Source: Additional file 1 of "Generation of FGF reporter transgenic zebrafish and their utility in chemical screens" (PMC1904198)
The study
The authors made transgenic zebrafish in which about 10 kb of the Dusp6 gene (upstream promoter plus part of exon 1) drives d2EGFP, a destabilised green fluorescent protein with a half-life of about two hours. Dusp6 is a target of FGF signalling, so the line is meant as a live, indirect readout of FGF activity.

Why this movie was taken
It is part of the basic description of the line. One living, untreated Tg(Dusp6:d2EGFP)pt6 embryo is held in low-melting agarose in a glass-bottom dish and filmed at low magnification, from late gastrula to bud stage (bud is about 10 hours post-fertilization). The single panel appears to be a grey differential interference contrast (DIC) image with d2EGFP in green. The methods give 5 min between images for the time-lapses; the interval for this clip is not separately stated. No clock or scale bar is visible in the two frames seen, and the exact view is not stated.

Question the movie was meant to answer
Where in the embryo is reporter fluorescence seen over this period, and does its position or arrangement change?

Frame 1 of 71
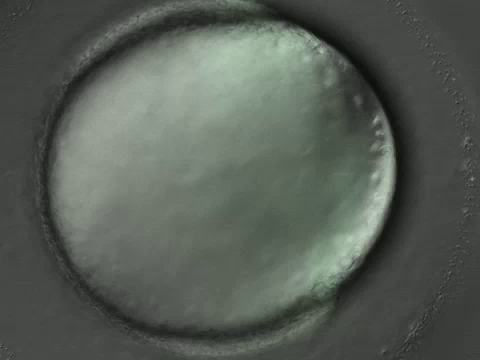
This is a zebrafish gastrula, in which a sheet of cells, the blastoderm, is spreading over one large yolk cell (epiboly). In zebrafish generally, cells at the advancing margin also turn inward to form mesoderm and endoderm, while the sheet converges toward the dorsal side to build the body axis. The margin secretes FGFs, which act through Ras and ERK to help specify and maintain mesoderm. ERK signalling induces Dusp6, a phosphatase that switches ERK off again, so the Dusp6 promoter reads out the pathway through its own feedback brake. Because d2EGFP must be made and matured but lasts only a couple of hours, it reports recent FGF activity with a lag, and the movie asks where that activity lies as the embryo changes shape.

Here epiboly is well advanced but unfinished: the blastoderm wraps most of the yolk as a cellular rim, then ends at two opposite shoulders, leaving a bulging cap of bare yolk at the vegetal pole. d2EGFP is strongest near these shoulders, with a faint haze between them, consistent with a marginal ring seen from the side. The paler glow toward the animal side is probably largely transmitted light or yolk autofluorescence. I can't yet tell dorsal from ventral.

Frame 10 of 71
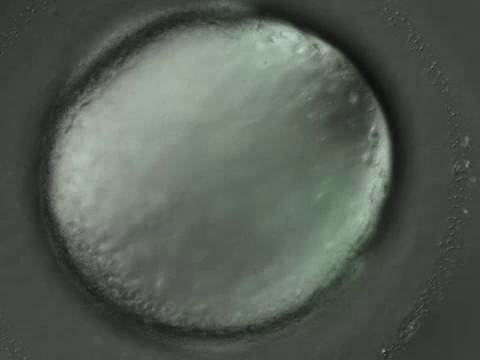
The blastoderm is continuing epiboly, and the bare yolk cap has narrowed from about 120° to 107° of the embryo's outline. One shoulder seems to have done nearly all the advancing, but the whole embryo has also turned by about 7°: surface texture and the yolk granules at the cap shift the same way. Allowing for that turn, the two sides have advanced by similar amounts, so the asymmetry is mostly tilt. Surface texture also slides toward the animal pole, so the embryo is probably rolling out of plane as well. In zebrafish generally, an actomyosin network in the yolk syncytial layer pulls the enveloping layer vegetally while deep cells spread beneath it (PMC12912265); neither layer is resolved here.

d2EGFP has travelled with the advancing margin, and its haze now reaches farther across the face of the embryo. Rolling and the movement of cells carrying existing d2EGFP could both produce this shift, probably alongside fresh expression maintained by marginal FGF, so it need not mean new FGF activity. The glow on the animal side rises and falls with the grey image, supporting transmitted light as its main source. Dorsal remains unidentified.

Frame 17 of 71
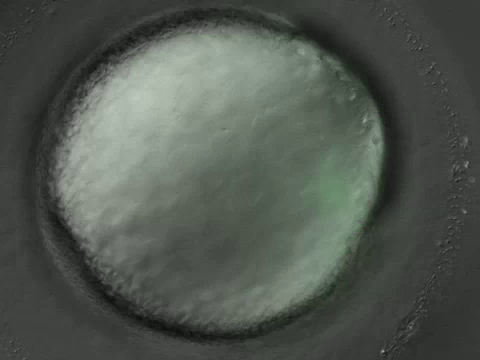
The blastoderm is now closing over the vegetal pole from both sides. Both shoulders creep forward, the one that had looked static now at least as fast as the other, and its notch flattens. The exposed yolk cap narrows to about 80° of the outline and bulges less, and the embryo is rounder. The embryo hardly turns in plane over this interval, so the narrowing from both sides favours real epiboly over simple tilting, although surface texture still drifts slowly toward the animal pole. Past the equator, the margin must shorten as it advances; in other zebrafish work, a contractile actomyosin band in the yolk cell pulls the attached blastoderm vegetally (PMC12912265).

d2EGFP has gathered from a diffuse haze into a more compact, somewhat brighter patch just behind the leading margin, while the patch itself has moved little. Probably the shrinking margin and convergence are crowding reporter-positive cells together, with continued FGF-driven synthesis adding signal; a focus change could also sharpen it. The patch might mark the dorsal margin, where convergence is strongest, but no axis is visible to confirm this.

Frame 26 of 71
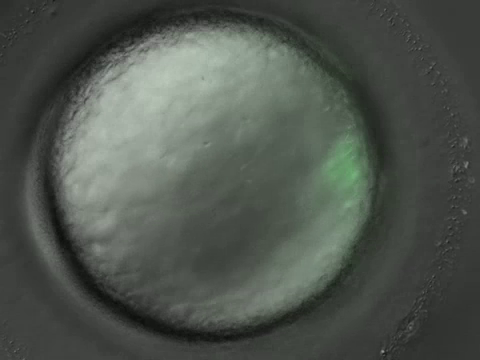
The blastoderm has nearly or fully enclosed the yolk: the bare cap with its exposed granules has shrunk away, both shoulders have merged into a smooth outline, and the vegetal end has drawn in slightly. This fits epiboly reaching its end, although the closing pore is not seen face on.

d2EGFP has shifted toward this closure site and become compact and markedly brighter, mostly in the second half of the interval. Reporter-positive margin cells arriving from all sides would pile up here. In other zebrafish work, they form the tailbud, where FGF signalling continues and supports posterior mesoderm progenitors. Crowding, ongoing synthesis and sharper focus could each contribute to the brightening. Closure of the whole ring could explain the patch, so my earlier suggestion that it marks dorsal is less needed.

At the animal side, a pale crescent now swells beyond the dark edge. It may be an early thickening of the future head, but slight rotation or refraction could produce it too.

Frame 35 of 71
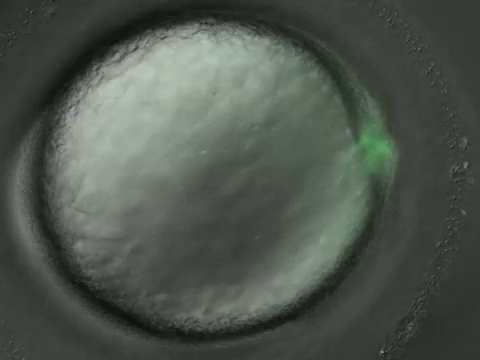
The embryo is probably reaching bud stage, with the closed margin building a tailbud. The reporter-positive patch first condensed at the vegetal edge, then came to straddle the yolk boundary, and now forms a distinct bump outside it, with a sharp notch between bump and yolk. The rest of the embryo's face hardly shifts meanwhile, so rolling explains little of this: the cells themselves have probably moved to the closure site and piled up there.

d2EGFP brightens further as the patch condenses, peaks around frames 29 to 31 at roughly 40% above its frame 26 level, then falls back by about a fifth as the mass moves into profile. Crowding of cells and sharper focus could both give such a brief peak. With a half-life of about two hours, the bump's signal fits recent or continuing FGF signalling in posterior progenitors, though inherited protein may contribute.

A cellular layer now tapers from the bump along one flank; it could be axial tissue or the edge of the tailbud, so dorsal stays open. The opposite crescent has also enlarged, making a forming head, probably with the prechordal polster, more plausible.

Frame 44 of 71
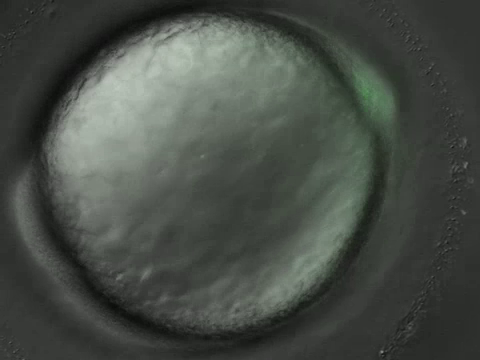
The embryo is mostly turning as a whole, chiefly in frames 36 to 38. The reporter-positive bump and the presumed head crescent have shifted in the same rotational sense around the yolk, by about 17° and 12°, and surface texture has turned the same way by about 8°, while debris outside stays put. The turn therefore explains much of the tailbud's shift, but perhaps not all of it.

As the bump rolled fully into profile, early in the interval, its notch disappeared; it has since lengthened into a wedge lying flat along the yolk. d2EGFP stays confined to this presumed tailbud but becomes more spread out and dimmer, mostly after frame 41. If frames are 5 min apart, this loss is faster than a two-hour half-life allows even with synthesis stopped. Spreading of progenitors along the extending axis, focus change or bleaching must therefore contribute, and the dimming is not evidence of reduced FGF signalling.

The crescent now ends abruptly on one side and tapers along the flank opposite the bump's taper, so the axis might run along either flank.

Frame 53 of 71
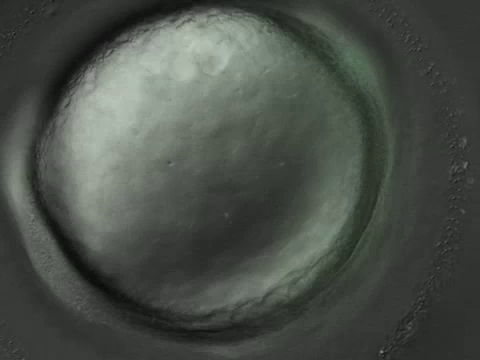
The embryo rolls out of plane, bringing its segmented axis into view. Surface specks sweep across the face, fastest in frames 48 to 51, and the presumed head crescent, nearly unchanged until then, extends quickly as a blurred layer past its once abrupt end while its granular, cellular body sharpens. The tailbud edges the opposite way around the yolk, so in-plane turning cannot explain this, and the speed favours a roll revealing tissue over sudden growth. Convergence and extension may contribute, but I can't separate them here.

Along the flank into which the crescent tapers, a thick layer comes into focus with a scalloped edge against the yolk. Its bulges are regularly spaced, so they are probably the first somites, the paired blocks of paraxial mesoderm beside the axis. That would put the embryo past bud stage and favours this flank as the dorsal one.

d2EGFP stays in the presumed tailbud but becomes paler and broader. Most of the fall comes by frame 47, before the fast roll, and is too quick for turnover alone if frames are 5 min apart; defocus, bleaching or spreading progenitors must add to it, so reduced FGF signalling remains unproven. The head crescent shows at most a trace of signal, too faint to call expression.

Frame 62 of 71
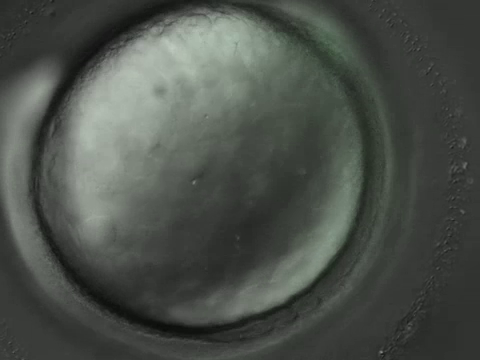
The embryo is segmenting: its paraxial mesoderm shows a row of rounded blocks, almost certainly the first somites, in the layer between presumed head and tailbud. Transverse boundaries cross the whole layer by frames 55 to 58, each block spanning about a twelfth of the yolk's diameter, or roughly 50 µm if the yolk is about 0.6 mm across, close to the segment step reported in zebrafish (PMC8821593). Another boundary shows at the tailward end by frame 60, fitting head-to-tail addition, although focus could also have revealed it. The outlines then fade as surface specks drift, so the blocks have probably left focus rather than dissolved.

Meanwhile the crescent creeps forward as a blunt, thick front and the tailbud slides the other way, narrowing the stretch of yolk between them. In-plane turning cannot move both ends oppositely, so the axis is probably lengthening, with some rolling. The somite-bearing flank joins crescent to tailbud and the gap between their ends looks bare. The joined flank is therefore dorsal, the gap ventral, and the blunt end anterior.

d2EGFP remains in the tailbud as a dim, flattened band, with a weak haze between it and the somites, which themselves show no clear signal. FGF and ERK activity is known to be high in tailbud and posterior presomitic mesoderm (PMC5847612), but a similar glow along this rim earlier makes the haze weak evidence. The head has no convincing signal.

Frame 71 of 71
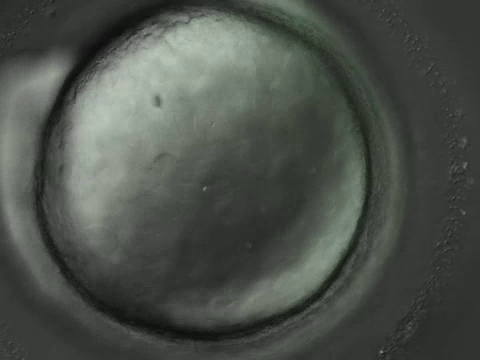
The embryo's head end probably continues to thicken while its axis, already segmenting, settles around the yolk. The presumed head advances slightly toward the tailbud, and its tapered front gradually becomes a broad, squared shoulder. In zebrafish generally, prechordal plate cells pile up here as the polster, beneath neural tissue thickened by convergence. The yolk shifts only slightly and the head widens relative to it, so drift alone doesn't explain this. However, surface specks move together and a blurred spot on the face sharpens, so a little rolling or refocusing could contribute. Somite outlines no longer show, probably because that plane is out of focus.

The tailbud has slid closer to the head, and its d2EGFP is now slightly fainter, close to the level of the surrounding glow, with weak haze along the dorsal flank. The head still has no convincing signal. Across the movie, the reporter goes from the blastoderm margin to a compact closure site, then a faint posterior domain. This fits FGF activity at the margin and then in tailbud progenitors, but the late dimming cannot be read as pathway shutdown.

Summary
FGFs from the gastrula margin act through Ras and ERK to support mesoderm, and ERK induces its own brake, Dusp6. Its promoter drives short-lived d2EGFP, which reports recent pathway activity with a lag. In frames 1–17 the blastoderm closed over the bare yolk cap from both sides while the embryo tilted slightly, and d2EGFP gathered near the margin. By about frame 26 the yolk looked enclosed, and the reporter had become compact and brighter at the closure site, peaking at frames 29–31. By frame 35 it filled a bump, probably the tailbud. From frame 41 that domain dimmed and broadened. A roll around frames 48–51 then brought the dorsal flank into view, where somite blocks were visible at frames 55–62, while the presumed head thickened and the two ends drew closer around the yolk. The clip therefore continues past bud into early segmentation. No clock is visible. A 5-min interval would make it about 5.8 hours and fits well: the cap in frame 1 suggests about 75% epiboly, near 8 hours in standard staging, and closure about 2 to 2.5 hours later matches bud at 10 hours.

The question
The movie answers this partly. Reporter fluorescence does change position and arrangement: it is weak near the advancing margin (frame 1), a patch behind the margin (frame 17), a compact posterior bump (frame 35), then a faint posterior domain with haze along the dorsal flank (frames 53–71). The shift from margin to tailbud is clear and matches live ERK imaging in other zebrafish work (PMC6337290). Whether the early signal forms a complete ring, and whether it is stronger dorsally, is not, because the embryo is seen from one side and rolls. The head shows no convincing signal, but weak or out-of-focus expression could be missed. Brightness cannot be read directly as FGF activity.

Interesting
1. The tailbud reporter roughly halves between frames 41 and 47, before the fast roll. At 5 min per frame, a two-hour half-life would remove at most about 16%, so turnover alone cannot explain it; defocus, bleaching or dispersal of progenitors must contribute. In the paper's second movie the tail signal also falls soon after bud but stays distinct, so some real decline is possible. Confidence in a biological cause is low. Light-sheet imaging with a constitutive nuclear marker, alongside dusp6 in situ hybridisation and phospho-ERK staining, would test it.

2. One side of the margin seems to advance first. An in-plane turn of about 7° in frames 1–10 accounts for most of this, and from frame 10 both sides advance. Confidence in a real dorsal–ventral difference is low. Tracking enveloping-layer, deep-cell and yolk nuclei with a dorsal marker such as gsc would settle it.

3. The head and the tissue ahead of the somites lack convincing signal even after segmentation begins. The paper's second movie shows a strong band in the presumptive hindbrain and midbrain–hindbrain boundary from about bud stage, so the reporter can be active there. Here the band probably lies out of focus or below detection. Confidence in true absence is low. Dorsal confocal imaging of the same line, comparing d2EGFP RNA with endogenous dusp6 RNA, would tell.

